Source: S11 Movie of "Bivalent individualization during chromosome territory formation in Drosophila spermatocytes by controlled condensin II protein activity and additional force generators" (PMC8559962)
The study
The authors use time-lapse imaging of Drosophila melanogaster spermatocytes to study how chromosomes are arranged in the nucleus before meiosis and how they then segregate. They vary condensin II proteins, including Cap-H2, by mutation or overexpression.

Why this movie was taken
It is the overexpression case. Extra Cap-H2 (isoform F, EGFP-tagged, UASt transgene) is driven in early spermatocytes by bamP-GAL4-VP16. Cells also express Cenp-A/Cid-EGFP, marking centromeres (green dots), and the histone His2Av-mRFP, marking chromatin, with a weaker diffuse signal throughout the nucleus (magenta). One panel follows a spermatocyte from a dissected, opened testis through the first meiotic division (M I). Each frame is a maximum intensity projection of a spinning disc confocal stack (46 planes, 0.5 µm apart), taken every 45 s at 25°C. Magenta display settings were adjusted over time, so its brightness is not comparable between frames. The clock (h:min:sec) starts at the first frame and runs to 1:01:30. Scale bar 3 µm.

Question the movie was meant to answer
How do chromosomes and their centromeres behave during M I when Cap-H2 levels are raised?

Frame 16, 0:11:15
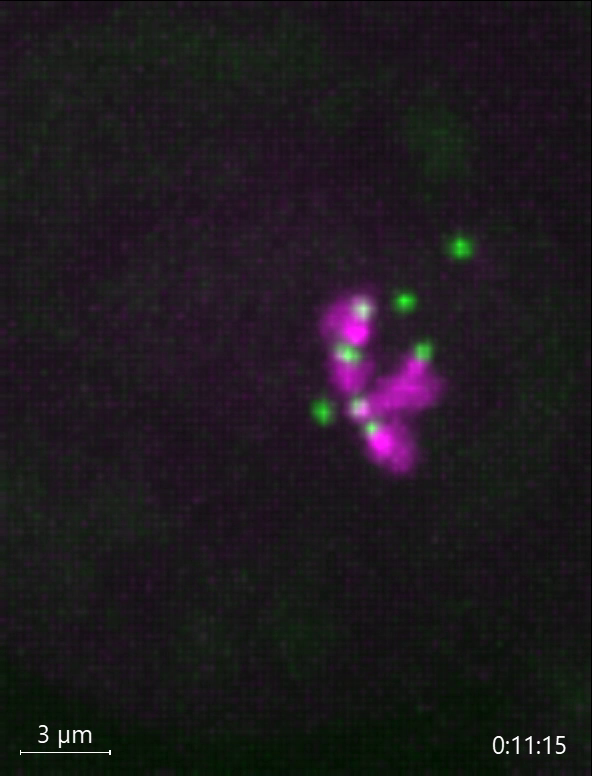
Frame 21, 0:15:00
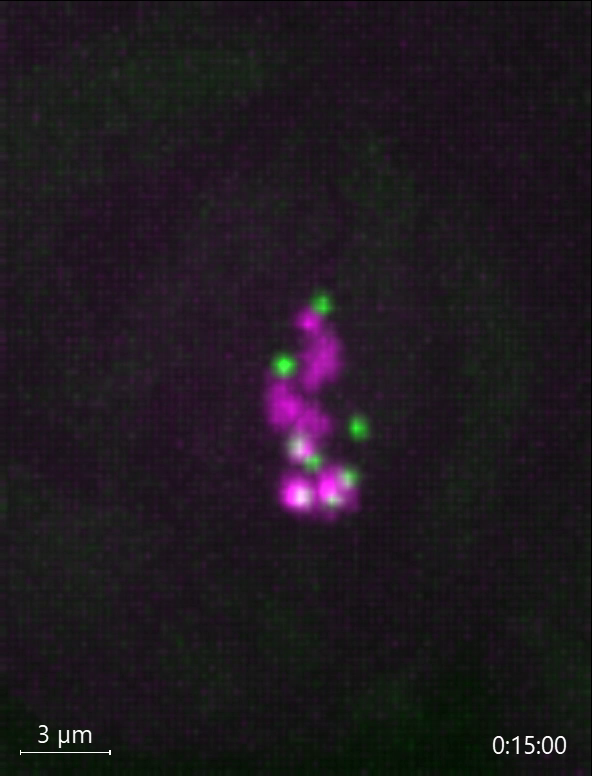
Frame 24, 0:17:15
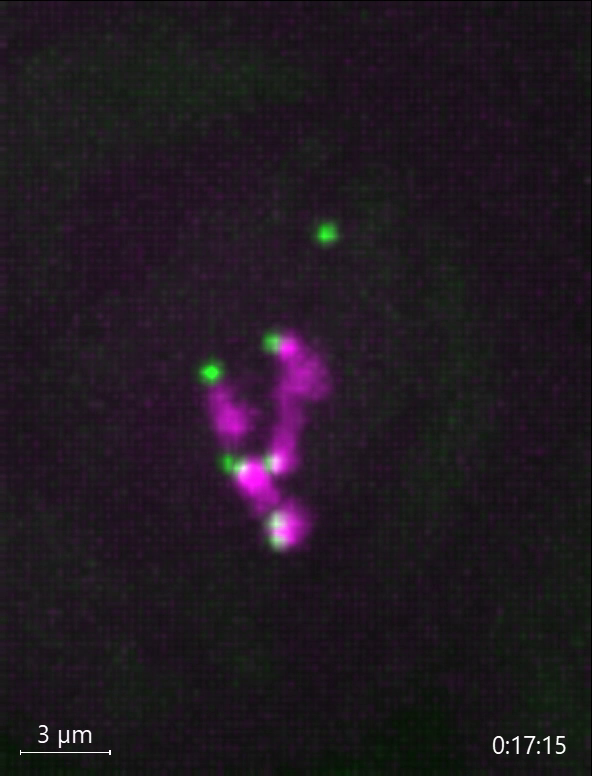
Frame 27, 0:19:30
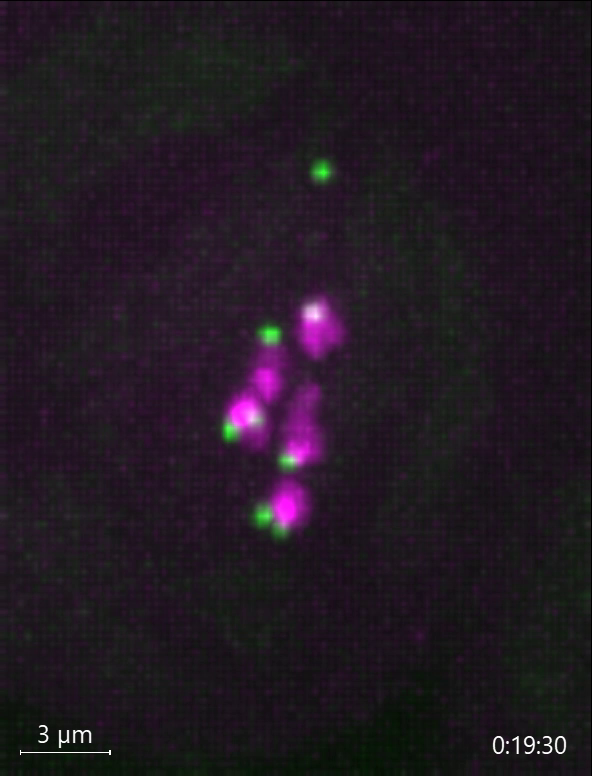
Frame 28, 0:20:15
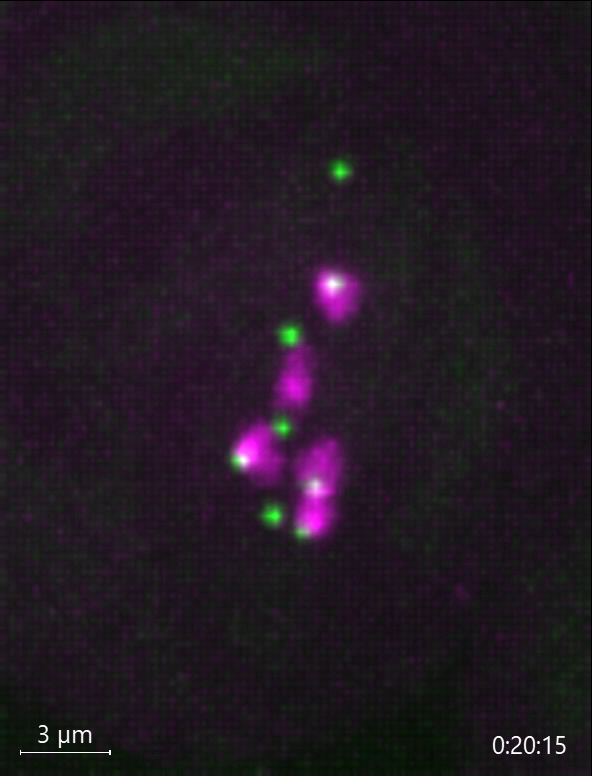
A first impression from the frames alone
One small bivalent, probably X-Y, keeps its link while all four large autosomes act as univalents. Seen: from 0:13:30 one pair with chromatin-poor centromeres keeps them about 3 µm apart with chromatin between, and it splits only at about 0:30:45. The four large chromosomes are already at or near the poles by 0:23:15. Inference: raised Cap-H2 removes autosomal links but spares the X-Y link, perhaps because X-Y conjunction is at rDNA and much more concentrated. The background does not say that the effect is chromosome-specific. Identity rests on His2Av content only.

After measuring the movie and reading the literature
Extra Cap-H2 unpairs autosomes but spares X-Y
In the one filmed fly sperm-forming cell with too much of the chromosome-organising protein Cap-H2, the ordinary chromosomes go to the poles singly while one pair, almost certainly X and Y, stays joined until anaphase; the source paper reports exactly this, from this cell.

Not tested here: no chromosome-specific label exists for this cell, and the conjunction proteins on autosomes were not examined in this genotype. The movie gives one overexpressing cell, so my counts are 1 of 1.

Male flies hold homologs together without crossovers, by a protein link that is concentrated on the rDNA shared by X and Y and sparse on autosomes. The first reader saw one pair stay joined at mid-spindle with extra Cap-H2, after the large chromosomes had left for the poles, and guessed X-Y.

The pixels bear this out. In 14 of 14 frames from 19:30 to 29:15 the pair's centromeres stay 2.98 ± 0.22 µm apart. They then part to 4.4, 5.5, 9.7 and 12.6 µm between 30:00 and 32:15. One centromere is brighter in 14 of 14 frames, ratio 1.40, as expected in direction for the Y though below two-fold; clipping lowers the ratio. The whole pair holds about as much His2Av as one large autosome. By 23:15 one large autosome lies near the upper pole and three near the lower. In the control, bivalents separate together; condensin II mutants clump instead.

One caution. Between 15:45 and 18:45 two large autosomes look joined by a thinning thread, with a gap and tail at 19:30. A null test on chromosomes that are plainly separate gave equal or higher values in frames 24-28; the candidate link stands out only in frames 22-23. It may be a leftover link, a tangle, or simple overlap, the last being most likely. So 'all four act as univalents' is confirmed for outcome and not disproved for early behaviour.

The main finding is already published. The source paper reports six univalents and one normal X-Y bivalent in 28 of 28 cells from four cysts and offers the rDNA explanation. Fig 8D shows this very cell with X, Y and chr4 marked, and the S9 text repeats the account. The nearest independent result is the same sparing of X-Y in tef mutants and in late-only MNM cells, where autosomal bivalents can also be pulled apart after nuclear envelope breakdown.

Seen: the persistent pair, its timing, its unequal centromeres, the early departure of autosomes. Inferred: X-Y identity (very likely) and Cap-H2 excess as cause (likely, from the paper). Untested: the rDNA mechanism and any autosomal link. The finding is real and correctly read, but ordinary against its own paper. Only the original z-stack could settle the thread.

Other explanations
1. The persistent pair is autosomal. For: no FISH; ratio under two-fold. Against: one centromere brighter in 14 of 14 frames; low chromatin for a whole bivalent; authors' marking. Probability 0.04.
2. X-Y merely splits late because anaphase is delayed. For: a 5-10 min delay occurs in tef mutants. Against as a replacement: autosomes left unpaired before 30:00. It affects timing only. Probability that it replaces the main account 0.02.
For the thread at 15:45-18:45:
3. Leftover homologous link. For: thinning strand and tail, values above null in frames 22-23. Against: not above null in frames 24-28; authors report independent univalents in 28 of 28 cells. Probability 0.25.
4. Tangle of non-homologous autosomes. Same evidence; homology unreadable. Probability 0.25.
5. Contact or overlap in the projection. For: separate chromosomes in the same frames reach 0.83; no z-stack. Against: tail and apparent continuity. Probability 0.5.

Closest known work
Nearest: PMC8559962 (source, opened): same finding, cell and explanation; nothing of the main finding is left as new.
Nearest independent: PMC9612826 (opened, passages): tef mutants; X-Y normal (n = 7), autosomes separate prematurely, some still joined at NEBD and pulled apart later; likens AHC loss to Cap-H2 overexpression. Differs in genotype.
PMC6538143 (opened, passages): late-only MNM; X-Y normal in all seven cells with premature autosomal splitting; in mnm nulls some bivalents intact at NEBD are rapidly pulled apart. Differs in genotype.
PMC4847790 (opened, passages): random univalent segregation without conjunction.
Listing only, not opened: PMC7529252, PMC2562520, PMC4344196, PMC9767379.
Left as new: at most the unproven autosomal thread in one cell.

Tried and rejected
Autosomal thread as an established link: rejected as unproven. Separate chromosomes in the same frames give equal or higher values in frames 24-28. My earlier start time of 14:15 is withdrawn: the dots used in frames 20-21 of a check were ambiguous or chr4. Tracing chromosomes in frames 13-19: too ambiguous, so stable X-Y spacing is dated from frame 27. Path brightness as the split time of X-Y: rejected, it dips to 0.14 while the pair is still joined. Magenta intensity across time: not used, display settings change. Literature search for such threads under Cap-H2 excess found no dedicated paper beyond the source.

